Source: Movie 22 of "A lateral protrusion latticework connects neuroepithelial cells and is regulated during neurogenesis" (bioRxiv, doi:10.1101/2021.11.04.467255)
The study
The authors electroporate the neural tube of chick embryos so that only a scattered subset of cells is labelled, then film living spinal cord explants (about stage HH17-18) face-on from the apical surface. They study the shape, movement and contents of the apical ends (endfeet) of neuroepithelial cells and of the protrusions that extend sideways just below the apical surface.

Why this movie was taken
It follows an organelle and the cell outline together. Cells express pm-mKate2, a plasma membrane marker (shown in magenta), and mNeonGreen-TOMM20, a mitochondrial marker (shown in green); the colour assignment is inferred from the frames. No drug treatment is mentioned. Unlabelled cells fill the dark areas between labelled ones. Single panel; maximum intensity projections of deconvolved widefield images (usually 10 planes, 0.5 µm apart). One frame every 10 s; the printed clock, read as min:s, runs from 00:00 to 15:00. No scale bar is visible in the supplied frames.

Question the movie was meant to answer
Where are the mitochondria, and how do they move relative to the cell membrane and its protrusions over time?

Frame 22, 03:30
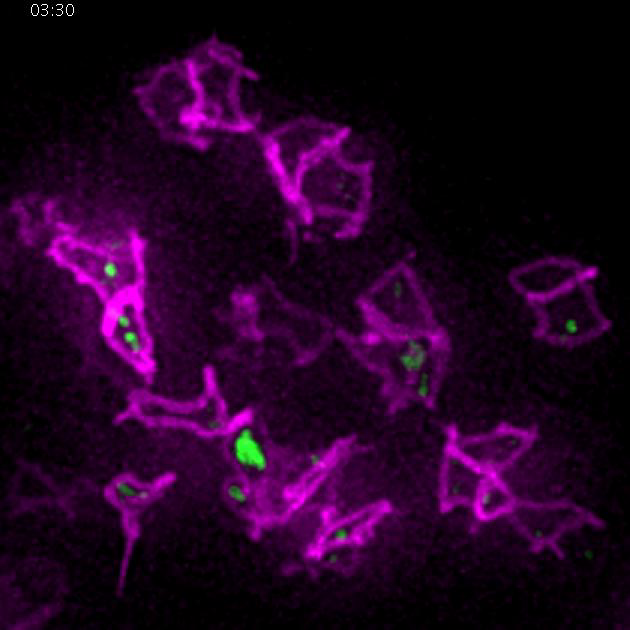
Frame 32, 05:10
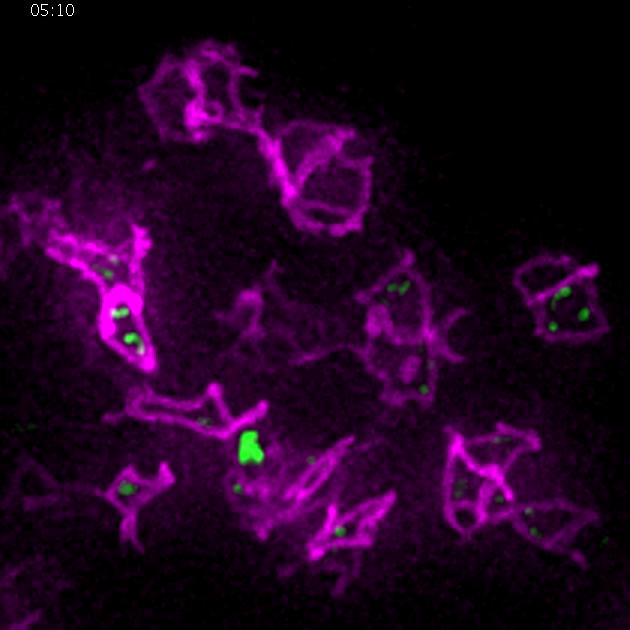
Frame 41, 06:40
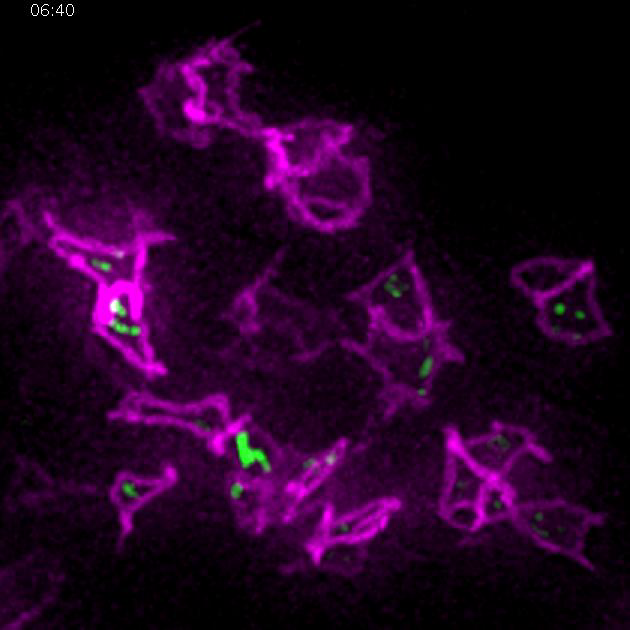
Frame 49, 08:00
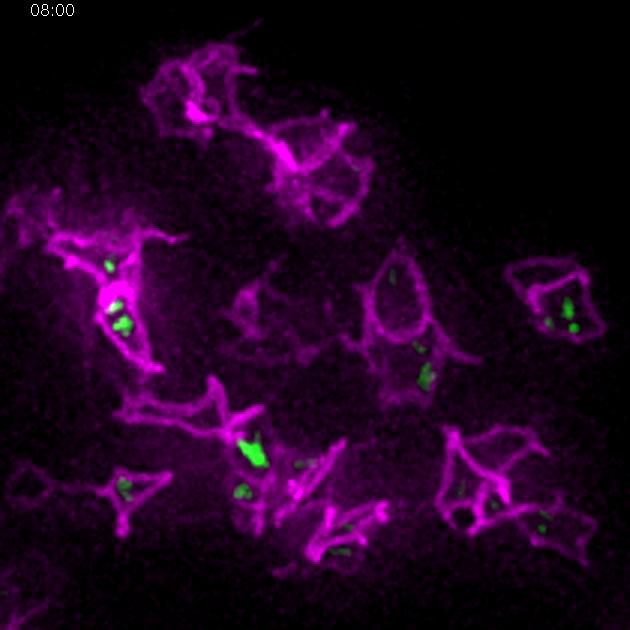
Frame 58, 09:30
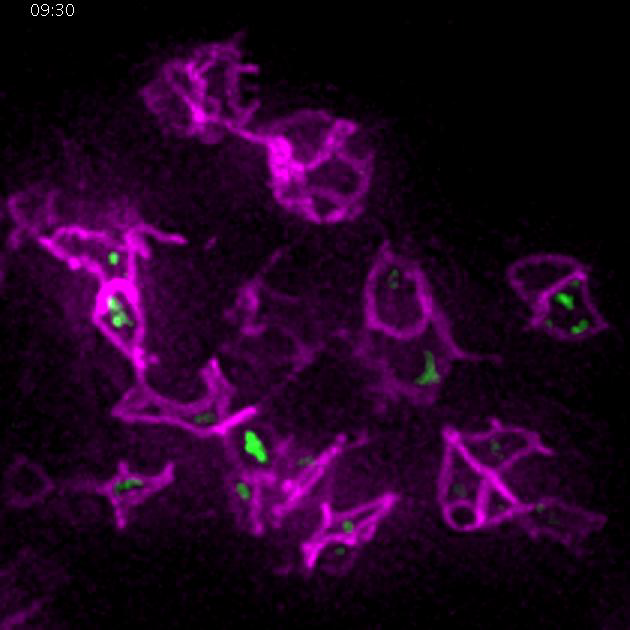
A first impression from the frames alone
A process from one cell reaches a distant cell, withdraws, and the contacted cell then bears a spike along roughly the same path. Seen: the upper endfoot's thin process lengthens from about 02:00, and by 03:50 it bends toward the knob of the faintly labelled cell with a faint continuation to it. By 04:10 most of it is gone. From about 04:40 to 05:00 the faint cell shows a new spike pointing back up that path; it is longer by 06:00 and still present past 09:00. Inference: contact may induce a reciprocal protrusion, or the distal part of the first process may have been left on the target cell by scission or trogocytosis. Neither possibility is in the notes. It happened once, and the faint continuation is near background.

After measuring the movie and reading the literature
Two cell protrusions nearly touch, one withdraws
In chick spinal cord, a thin protrusion from one cell nearly or briefly touched a corner of another cell that was probably already starting to protrude, then pulled back while the second cell's spike grew; such meetings are already described, and this single event cannot show whether touch made the spike grow.

What cannot be tested here comes first. With one membrane colour and a projection, this movie cannot prove that two cells touched, say which cell a thin strand belongs to, or show that touch caused growth. There is one event in one pair.

Neuroepithelial cells in the chick spinal cord send thin protrusions sideways beneath the apical surface, past unlabelled neighbours. The first reader saw one reach a faintly labelled cell and withdraw, after which that cell bore a spike, and proposed induction by touch or a fragment left behind.

The approach is real. The gap closes from over 4 um to about 0.6 um at 03:40-03:50 and reopens within 20 s. In two frames the pixels between the tips exceed all 19 control frames; in the next they do not. A second test of continuity was not decisive. Touch is likely but unproven.

Was the spike new? Probably not entirely. After drift correction the faint cell's corner had already advanced about 0.6-0.7 um by 03:20, about a quarter of its final 2.5 um. But its box intensity passed 3 sd in only 1 of 5 earlier frames, or 0 of 5 with the stricter correction, and rose sharply at the approach. The largest growth step came about 50 s later. So the first reader's refuter, an earlier spike, is met only in part, and an effect of touch stays open.

The later spike lies 0.9-1.4 um beside the first process and lengthens for minutes, which is unlike a remnant, though a swinging strand is not excluded. In two-colour Movie 12, the one pair measured, the green spike holds little or no magenta after withdrawal.

Across four approaches scored by eye and tip position, the partner grew afterwards in two (this one and the second in Movie 12) and not in two (the first in Movie 12, and Movie 9). Spikes also arise with no labelled partner, here in one clear cell and in Movie 6, but unlabelled partners cannot be seen.

The paper already reports that protrusions of distant cells meet tip to tip, extend along each other and retract, and uses this movie only for mitochondria. Contact-dependent growth has been tested in fly cytonemes and in spines touched by microglia. What is left as new is one timed example.

I put two independently active protrusions at about 70%, an effect of touch at about 20%, and a remnant or pure overlap at about 5% each. Matched contacts and non-contacts in two colours would decide.

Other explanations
1. Touch promotes or steers growth (about 20%). For: intensity step at f23-f25 and growth at f29; 2 of 4 scored approaches followed by growth, including two-colour Movie 12; contact-dependent growth is established elsewhere. Against: reach had begun rising before the touch; 2 of 4 approaches were not followed by growth; no matched rate.

2. Tip left behind by scission or trogocytosis (about 5%). For: one colour; fast fade of the upper process; its dim end and the spike are similarly bright. Against: at f25 the upper process runs down as a separate strand; the spike lengthens and brightens for minutes; it is offset 0.9-1.4 um, though an anchored strand could swing that far, so this is weak. In 1 of 1 two-colour pair measured (Movie 12, f55-f61) the green spike had magenta maxima of 63-68 against a background 95th percentile of 54-57 and 227-241 in the magenta protrusion: slightly above background, so a trace is not excluded.

3. Overlap in projection or focus change without touching (about 5% as the full account). For: gap never closes in the means; non-unique path score. Against: bridge above all controls in 2 frames; cannot explain minutes of spike growth.

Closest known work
Nearest: PMC8995095, the published version of the source (opened by passage). Same tissue and behaviour: distant endfeet protrusions meet tip to tip and retract. What is left as new: only one timed example in which the partner's spike grows as the other withdraws, with no cause shown.

PMC9203819 (opened by passage): Drosophila FGF-source and ASP cytonemes touch and part, with contact-dependent reciprocal guidance tested genetically. Same idea; other tissue; mechanism untested here.

PMC5964317 (opened by passage): microglial contact induces spine head filopodia toward the process, 39% of contacted (n=31) against 7% of non-contacted spines (n=28). Same order; other cells; has the contact statistics missing here.

PMC6781437 (opened by passage): Eph/ephrin trogocytosis in cell repulsion. Precedent for the scission rival only.

PMC11789279 (opened by passage): mouse spinal cord progenitor protrusions, average lifetime 4 min. Same class of dynamics; partner growth not reported in the passages read.

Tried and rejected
- Uncorrected spur box: z 5.5 at f18 and 9.3 at f22 looked like a clear earlier spur, but drift moves the cell edge into the box. Replaced by the drift-corrected test, which weakens the claim.
- My first statement that growth was flat through the touch held for tip height but not for box intensity, which rose at f23-f25.
- Automated spike count: 106 new tracks, many on cell outlines; not used as a rate.
- Best-path bridge test: not decisive.
- Brightness as a label of origin: spike, cell edge and dim process end overlap.
- Tip tracking after f58: spike drops below threshold.
- Knob drift is itself uncertain (up to about 6 px by f32, against 3.5 px for the whole frame), as the knob changes shape; both are reported.
- Searches found no paper on contact-then-growth between neuroepithelial endfeet.

